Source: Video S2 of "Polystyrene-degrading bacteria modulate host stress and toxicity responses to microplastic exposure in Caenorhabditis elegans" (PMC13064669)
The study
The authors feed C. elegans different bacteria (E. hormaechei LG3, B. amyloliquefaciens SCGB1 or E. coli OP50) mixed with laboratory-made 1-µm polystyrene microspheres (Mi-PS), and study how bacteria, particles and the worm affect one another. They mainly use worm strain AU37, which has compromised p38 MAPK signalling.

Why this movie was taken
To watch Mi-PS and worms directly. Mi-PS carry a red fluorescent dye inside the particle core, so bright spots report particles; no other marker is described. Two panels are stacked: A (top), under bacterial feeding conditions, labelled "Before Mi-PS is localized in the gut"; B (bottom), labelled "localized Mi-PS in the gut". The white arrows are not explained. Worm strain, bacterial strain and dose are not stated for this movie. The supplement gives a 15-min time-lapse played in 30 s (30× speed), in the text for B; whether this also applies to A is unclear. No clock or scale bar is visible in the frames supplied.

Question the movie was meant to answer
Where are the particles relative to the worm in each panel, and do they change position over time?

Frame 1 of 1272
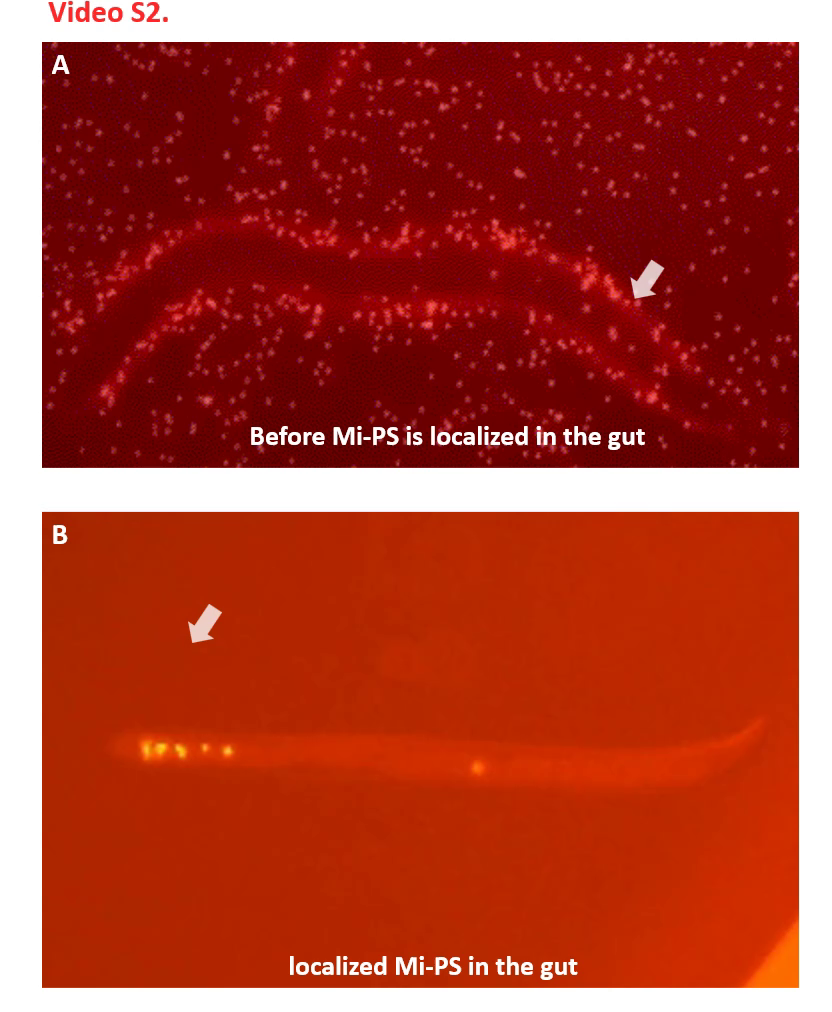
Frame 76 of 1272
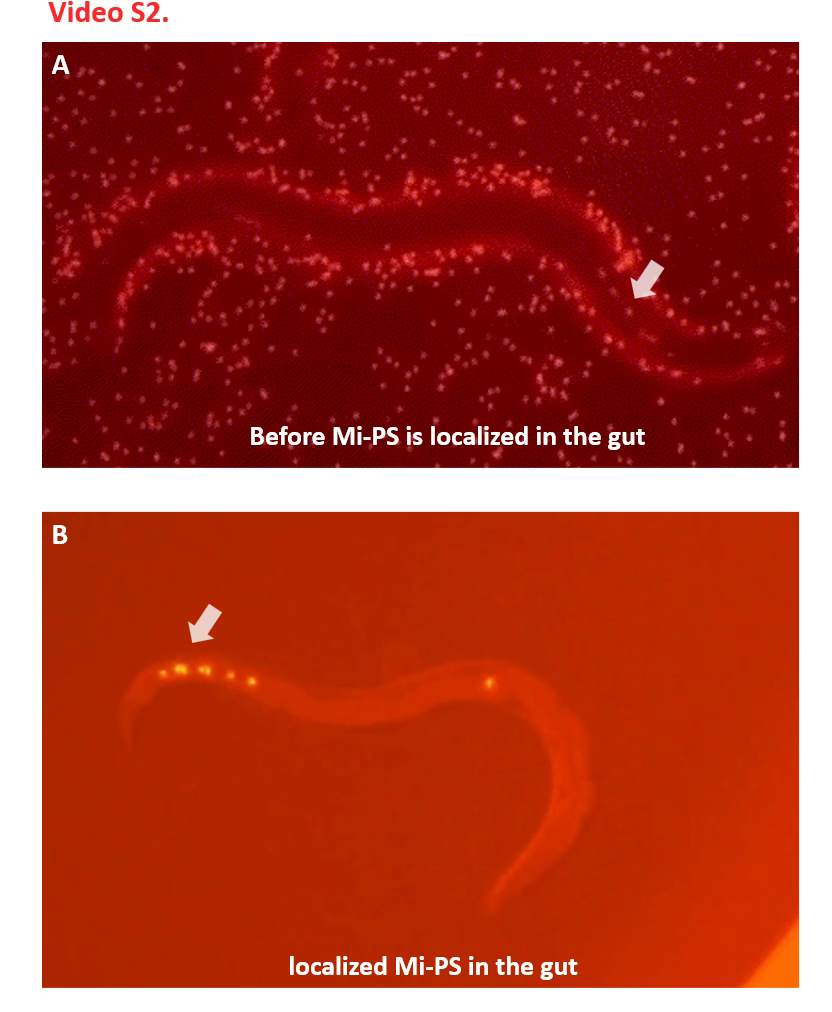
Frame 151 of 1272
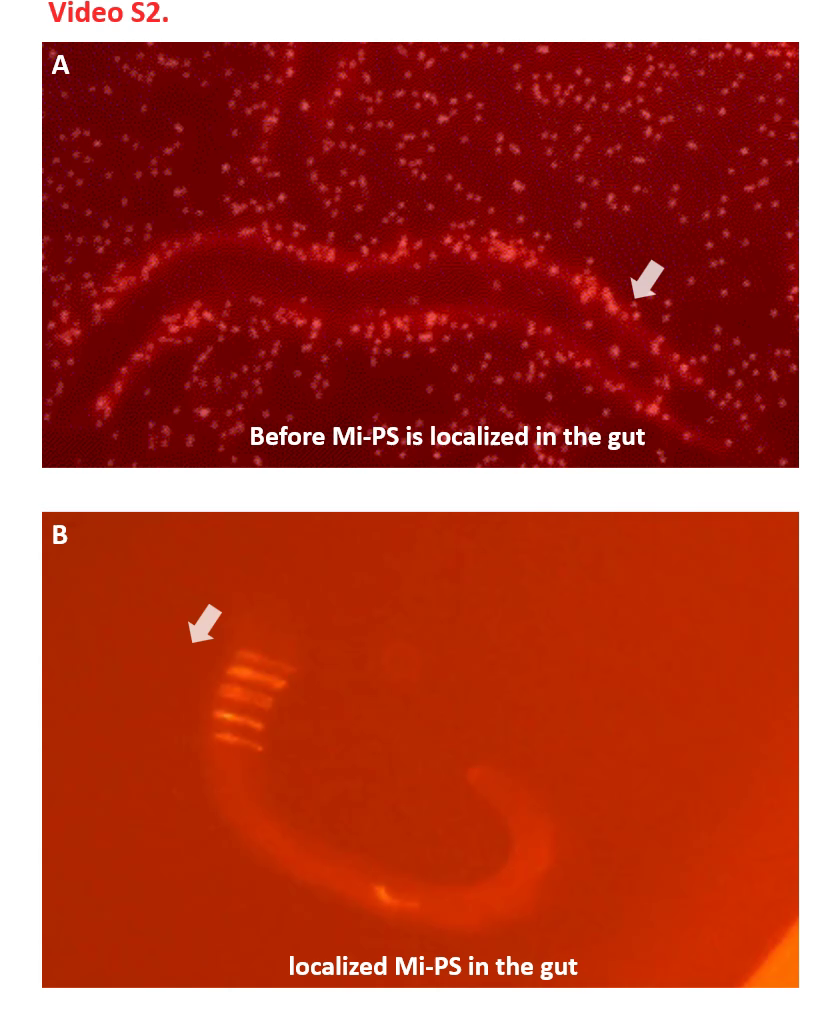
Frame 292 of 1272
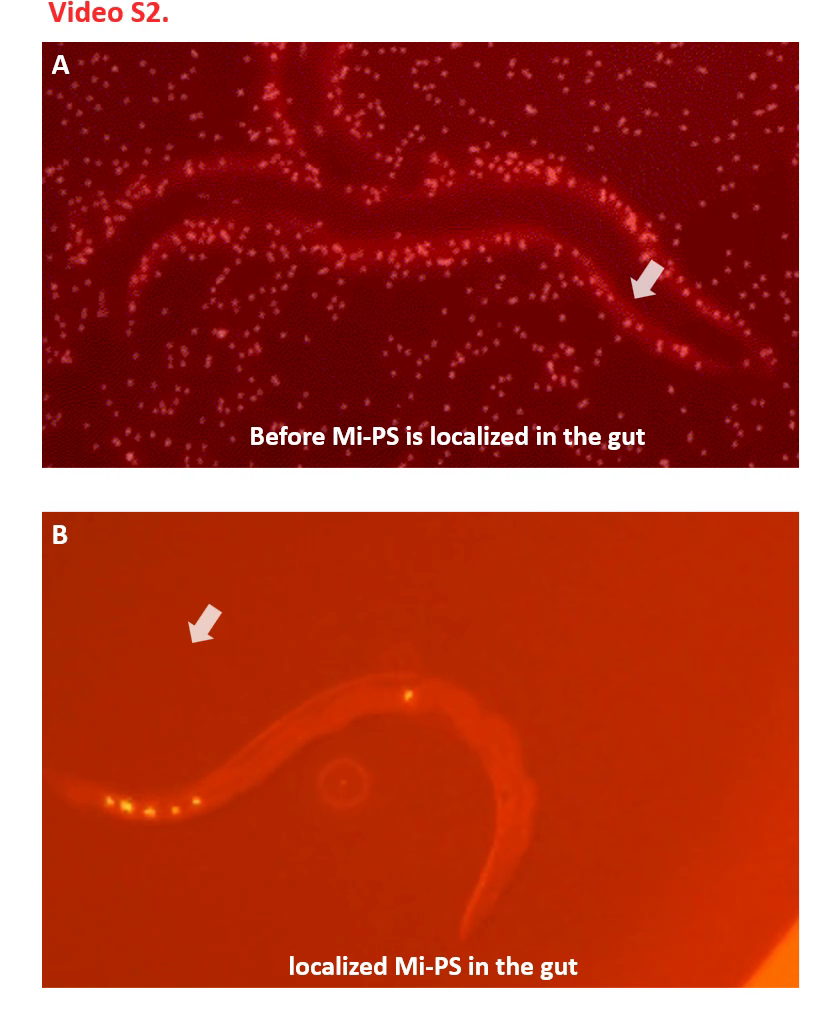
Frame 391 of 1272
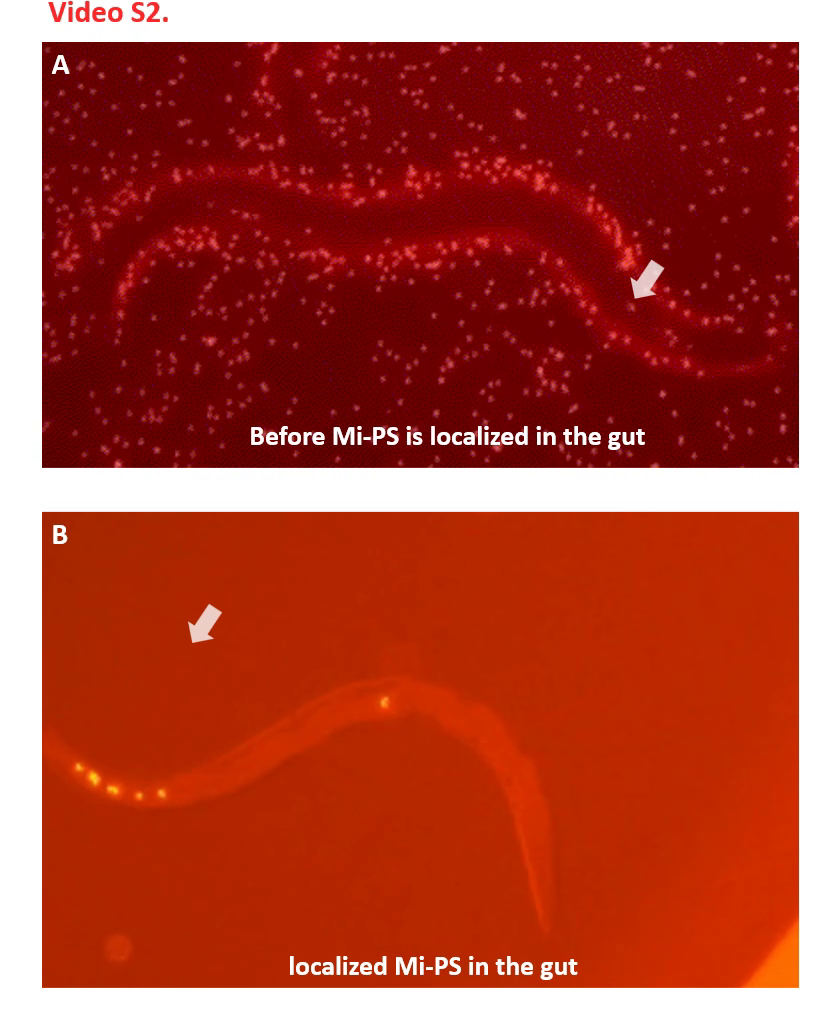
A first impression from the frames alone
Mi-PS already travel inside a worm labelled as not yet having gut-localized particles. Frames: faint spots inside the body outline rest near the tapered end, smear into midline streaks and reappear as separate spots in the far trunk. The flanks and free particles make no such run. Inference: this is rapid luminal transit, so 'before localization' would mean a stage when particles pass through without being kept, not a particle-free gut. The A/B contrast would then be transit versus retention, not outside versus inside. Faint spots above or below the body are unlikely because the streaks follow the body's curve.

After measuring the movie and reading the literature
Plastic beads move inside a feeding worm
In one looped clip of one worm, faint fluorescent plastic beads move along the inside of a body labelled as not yet holding any, which fits the paper's own video legend that this panel shows beads passing through the gut.

A worm feeding among fluorescent plastic beads swallows some, and they move inside it. Panel A shows this once, in one worm, despite the label 'Before Mi-PS is localized in the gut'. The first reader saw the motion correctly. What is missing comes first: there is no depth information, no lumen marker, no non-feeding control, no clock for panel A, and no bead is seen leaving.

In the straightened trunk, faint spots lie inside the narrow right part at frames 22-28, smear into streaks at frame 31, and advance about 140-150 px, over two body widths, by frames 46-49. Between frames 31 and 43 agar beads move 6.5 px with the stage, and about 2 px along the panel, while the streak moves 70-80 px. The tip swings, but moves only tens of pixels along the axis, so a worm sliding past the camera does not explain the run. Separate spots are then seen in the far trunk from about frame 73 to 118. Whether they are the same beads is not shown: a direct search of the stretch between found nothing above noise from frame 49 to 79. Nor are they at rest; they keep drifting, and a later group near the middle has no steady direction. The clip loops every 153 frames or so, so its eight-odd passes are one event. In panel B, by contrast, gaps between five retained beads stay constant while the worm bends strongly (183 of 302 sampled frames).

Flow in the gut lumen is the best explanation (0.88), inferred from position, axis and collective motion. Beads in a film or on the surface remain possible (0.08). Whether feeding or the defecation programme drives the flow is untested, since head and tail are uncertain.

The reading is not new. The legend describes S2A as ingestion, excretion and 'passage of Mi-PS particles through the digestive tract', and S2B as particles 'not excreted'. The counting protocol clears unretained beads first, and Figs 4, 5, 7, 8 and S12 count or show only what remains. Outside the paper, gut particles are known to be moved back and forth during defecation (PMC9492717), and beads to be emptied on food within 35 minutes (PMC4938646).

So the motion is confirmed, and transit versus retention is supported mainly because the authors say so too. A clocked recording with head and tail identified would be needed to go further. As a lead it scores low.

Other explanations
1. Beads in a liquid film above or below the body, or on the cuticle: 0.08. For: no optical section; many beads crowd the flanks. Against: run stays within the outline and along its axis while flank beads a few tens of px away do not follow. 2. Whole worm sliding in its own track: 0.02. For: a crawling worm keeps its outline; tip does shift tens of px. Against: run is 140-150 px. 3. Stage drift, splice or compression: 0.02. For: there is drift and a loop join. Against: drift is shared with the agar and mostly vertical; event lies inside one loop. 4. Defecation-driven to-and-fro flow instead of feeding-driven flow: about 0.45 as a sub-version of luminal flow. For: sudden axial run, later mixed directions, as in PMC9492717. Against: no expulsion seen; orientation and timing unknown.

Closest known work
PMC13064669 (source; text passages, figures 4, 5, 7, 8 and supplement pages opened): same movie, already captioned as passage versus retention; no kymograph or speed. PMC9492717 (opened), nearest other paper: gut particles in C. elegans are driven back and forth by the defecation programme; it states tracer passage in 3-10 min and mean residence under 2 min, and follows 0.5-µm fluorescent particles over 5-60 min. Differs: flow was filmed by DIC, no polystyrene retention question. PMC4938646 (opened): 0.5-µm beads fill feeding worms and, on food, begin to empty after 5 min and are gone within 35 min; a staging method. PMC12157050 (opened): labelled polystyrene microparticles in the gut lumen; still images. Left as new: only the measurements of this one clip.

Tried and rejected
Counting repeated passes as replicates: rejected, a 153-frame loop. One unbroken track from right to left: rejected, no signal over 3 SD in the gap. Calling the left cluster at rest: rejected, it drifts 50-60 px. Phase correlation over 31-79 and 31-118 failed (error 0.84 or more, most rows 0.89-0.97) and was replaced by stepwise registration. Streaks at frames 52-55 near the arrow: not counted, they lie at the flank beside the swinging end. Two bright spots that enter the strip near x~270 and ~350 are near-stationary flank beads and were not counted. Speed in µm/s: not given, no scale or clock for A. First centreline script crashed, rerun in 19.

